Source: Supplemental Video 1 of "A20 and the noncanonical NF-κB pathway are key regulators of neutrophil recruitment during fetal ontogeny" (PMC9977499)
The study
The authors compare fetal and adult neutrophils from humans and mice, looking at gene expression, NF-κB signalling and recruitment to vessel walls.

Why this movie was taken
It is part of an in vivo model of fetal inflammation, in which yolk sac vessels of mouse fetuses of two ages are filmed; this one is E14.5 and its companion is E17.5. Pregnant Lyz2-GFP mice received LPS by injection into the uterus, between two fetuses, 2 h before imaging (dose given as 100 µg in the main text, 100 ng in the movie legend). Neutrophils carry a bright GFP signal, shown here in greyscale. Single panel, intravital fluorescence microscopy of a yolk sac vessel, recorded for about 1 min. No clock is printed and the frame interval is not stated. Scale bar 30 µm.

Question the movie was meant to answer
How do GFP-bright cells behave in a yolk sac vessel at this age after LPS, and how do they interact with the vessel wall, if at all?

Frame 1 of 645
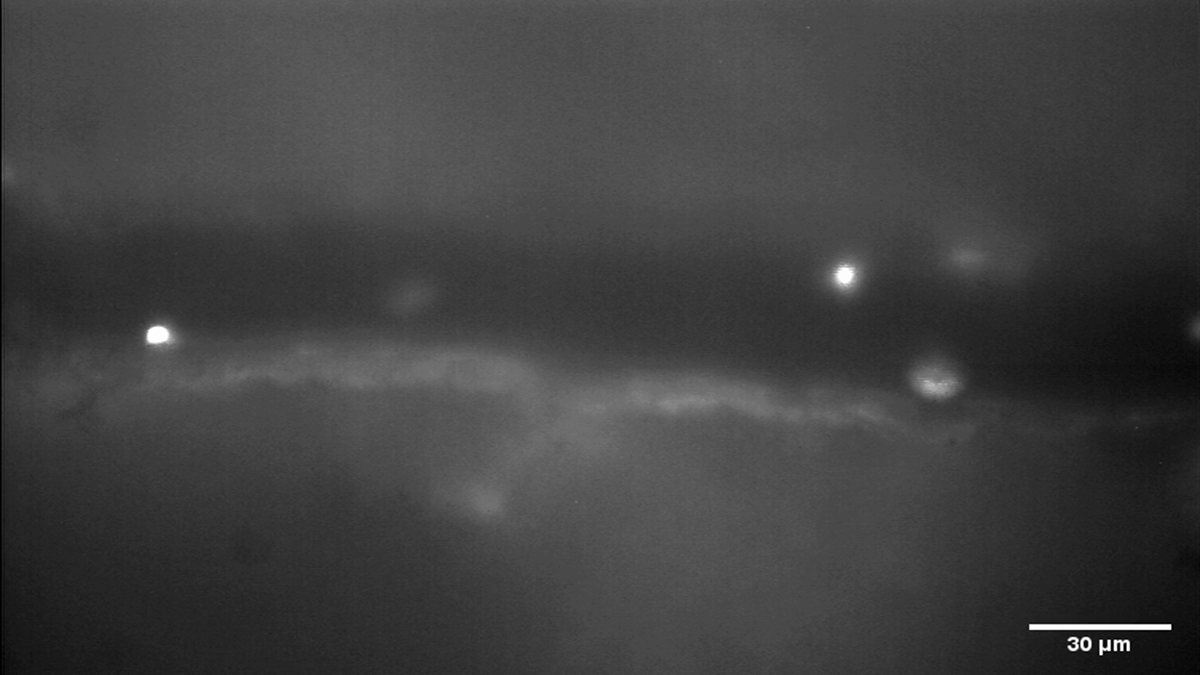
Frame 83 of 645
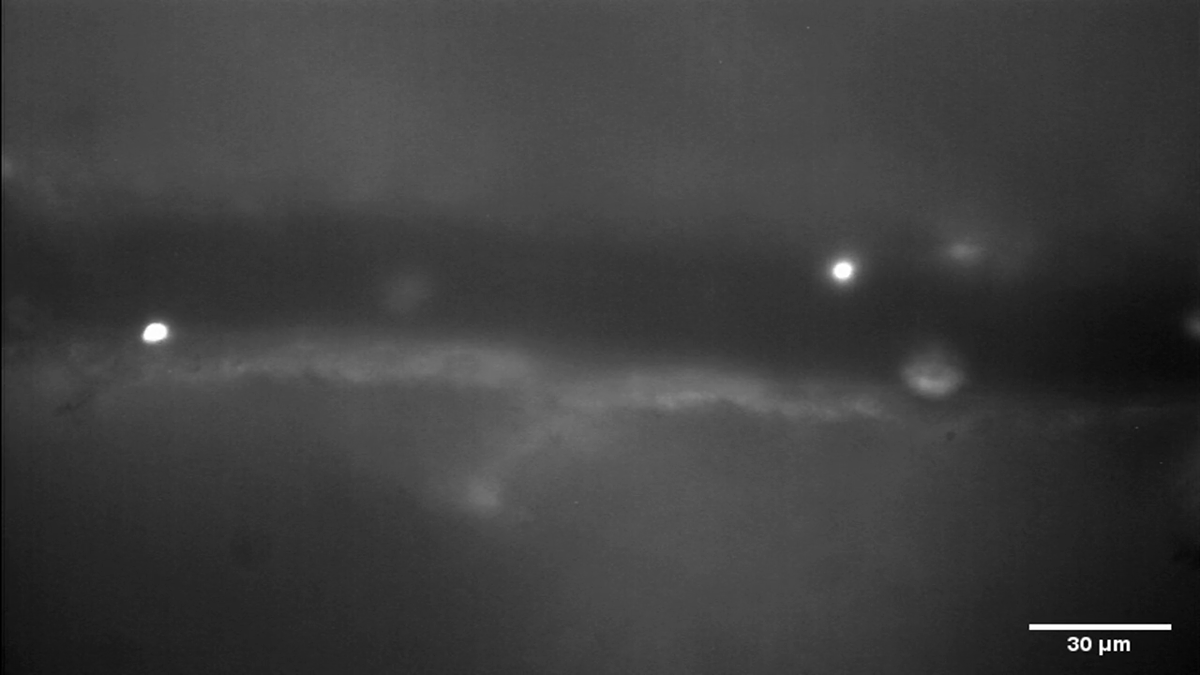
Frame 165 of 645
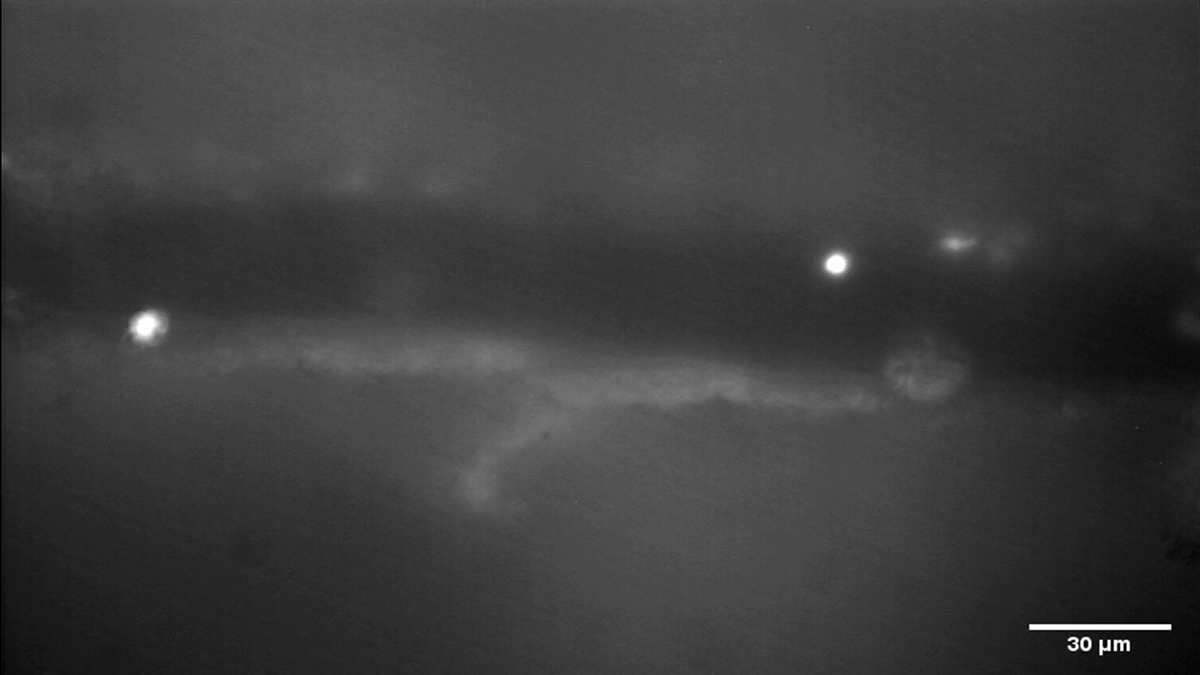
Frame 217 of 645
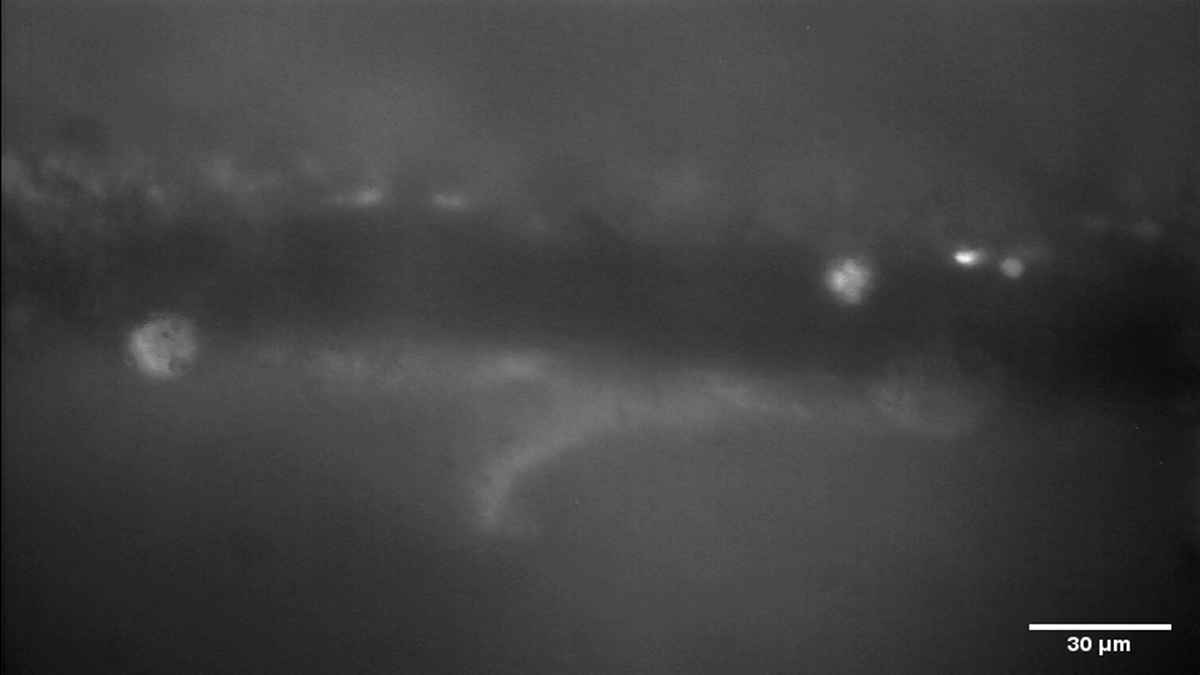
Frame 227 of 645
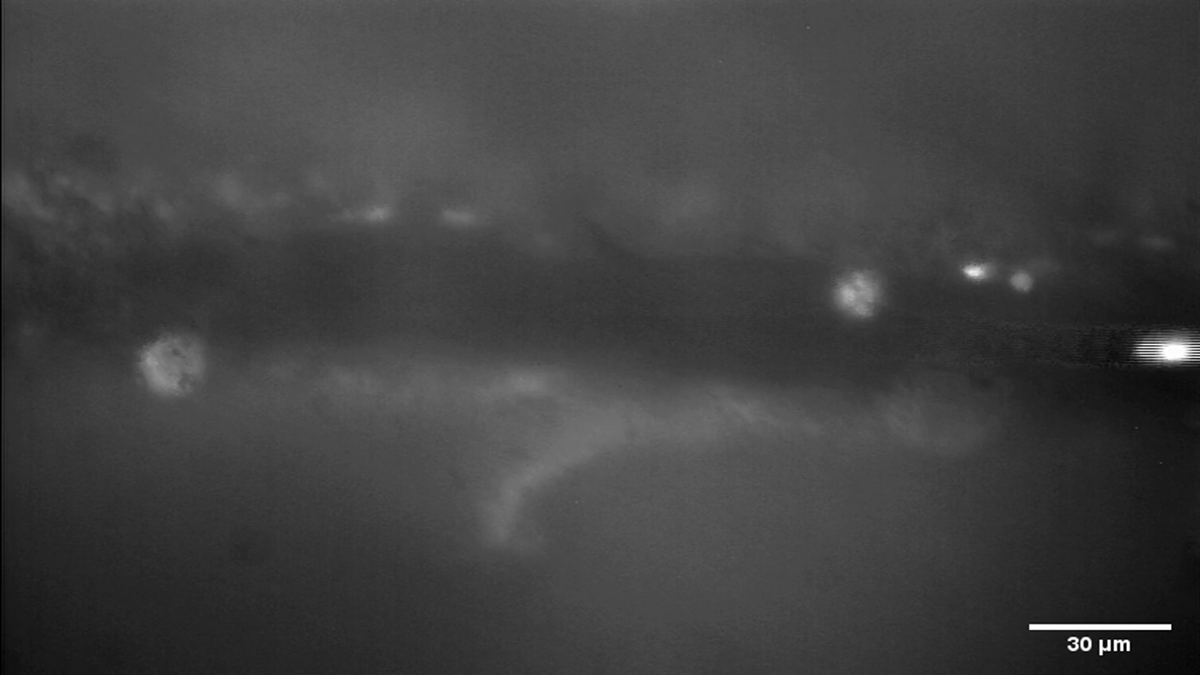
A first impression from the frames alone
One capture per minute and only a few held cells would imply short residence if that rate were typical. Seen: three clear held cells plus a faint one and some small wall bodies at the start, about twenty labelled passages, one apparent capture and no visible loss. Inference: a steady gain of about one cell per minute over the 2 h after LPS would leave many more cells than are present, unless capture began recently, this event was a lucky one, or held cells later detach or emigrate. At steady state, a few held cells and one capture per minute would mean residence of only a few minutes. One event gives a very uncertain rate, but the mismatch suggests that retention, as well as capture, could limit fetal neutrophil recruitment.

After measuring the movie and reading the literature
One minute cannot fix how long cells stick
In this one-minute film of a fetal mouse vessel three white blood cells stay stuck and one more sticks, but counts this small fit stays of anywhere from about two minutes to no release at all, so they do not show that poor holding limits recruitment in younger fetuses.

The tests that would decide this, long recordings of several vessels at both ages with saline controls, could not be run. The one comparison available went against the stronger claim: held cells were seen to leave in the older fetus, not in the younger.

How many cells sit on a vessel wall depends on how often cells are caught and how long they stay. The first reader saw one catch in a minute but few held cells two hours after LPS, and suggested short stays. The counts are right.

At E14.5, 3 of 3 bright cells hold their places throughout. About 20-25 cells race past. One is caught: its site is empty until frame 417, it appears at 419, creeps about 12 um and stays. None of these four leaves, though the new one is followed for only 22 s. Fainter bodies fade with focus and cannot be scored. Times assume 10 frames per second, from the clock in Video 3.

One event allows 0.024 to 5.2 captures per minute, or 2.8 to 622 cells in two hours. Three held cells lie at the very edge of that range without any loss. Fitting held, caught and lost cells together favours a stay of 5-10 min, yet two minutes and no release at all both remain acceptable; one minute does not. If catching began only in the last half hour, the mismatch nearly vanishes. The film may also have been picked because it shows an event (inference).

At E17.5, four held cells leave within 84 s. Two go with no visible contact, after at least 12 s and about 40 s. One is far out of focus and was held only 7 s on film. One has an uncertain identity across a focus jump and is passed closely by another cell. With 10-14 held bodies by eye (10-16 by spot count), this gives a mean stay of some 3.5-5 min, with limits of about 1.4 to 18 min. Why they let go is untested. Zero losses among the clear E14.5 cells is no surprise at that rate (P 0.40-0.51), so the ages are not shown to differ.

The paper counts adherent cells only. Most E14.5 LPS values are zero, so this segment is not typical. Lower ICAM-1 binding at E14.5 than in adults would favour weak holding, but does not measure it. Film density exceeds the plotted maximum by the printed bar, unexplained. Adult work already separates arrest from sustained holding; the 2013 yolk sac paper could not be opened. What remains is a modest lead from one E17.5 film.

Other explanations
A. Short residence (minutes) at E14.5: about 20%. For: best fit 5-10 min; held cells can let go at E17.5. Against: 0 losses in 216 cell-s. One minute is rejected (2 x delta lnL 6.9); longer stays are not.
B. Retention worse at E14.5 than E17.5 and limiting recruitment: about 7%, a subset of A. For: E14.5 neutrophils bind less ICAM-1 than adult ones in vitro (Suppl. Fig. 2F), which would predict weaker holding; E14.5 v E17.5 is not marked as different there. Against: all seen losses are at E17.5. The difference is not significant: P of zero losses at E14.5 is 0.40-0.51 on the clear cells; a second set of 0.14-0.22 counts dim bodies that I now regard as not scorable.
C. Held cells leave by emigration: under 5%. No crossing seen in the minute; untested beyond it.
D. The capture is a focus artefact: under 2%. A streak precedes it, neighbours stay sharp, the cell creeps before stopping, and the site was empty before.

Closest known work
Nearest opened: PMC2217554 (matching passages): Syk-deficient leukocytes in adult mouse cremaster raise adhesion normally in the first 3 min of fMLP, then return to baseline. Same: arrest and sustained holding are separate steps. Differs: adult, knockout, population counts, no single-cell residence.
PMC9977499 (source, opened): same movies; adherent counts by age only.
PMC5078115 (opened, matching passages): review; rolling and adhesion in yolk sac vessels low early and rising with age. No residence times in those passages.
PMC7858264 (opened, matching passages): guide to the same preparation; surgery alone gives some rolling and adherent cells, so held cells need not be due to LPS.
PMC3713423 (Sperandio 2013, yolk sac ontogeny): could not be opened; may contain such data.
PMC3818079 (search abstract only): chemerin15 causes adherent cells to detach.
Left as new: only a description of single held fetal neutrophils letting go at E17.5, in one film.

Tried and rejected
Centroid tracking of the x = 935 cell failed out of focus; replaced by fixed-site contrast.
Counting dim E14.5 bodies as held without loss (539 cell-s): withdrawn, they cannot be followed continuously.
E17.5 cluster change at frame 245 as a capture: rejected, an existing body appears to swing round. E17.5 cell at x = 370 arriving at frame 760: rejected, a faint body is there at frame 729, arrival time unknown.
E17.5 releases checked one by one: x = 602, far out of focus, held only about 7 s on film; x = 798, at least 12 s; x = 258, followed about 40 s, crossing a focus jump near frame 355; x = 390, followed from about frame 75, identity across that jump uncertain, a cell passes close beside it at frames 423-425 and it is gone by 443. Only the last two exceed 30 s. The earlier wording that releases followed a jolt is dropped except for the last cell.
E17.5 held bodies by automatic spot count: median 10 or 16 by threshold, against 10-14 by eye.
Capture rate between ages, 1 in 64.5 s v about 3 in 83.6 s: P = 0.64.

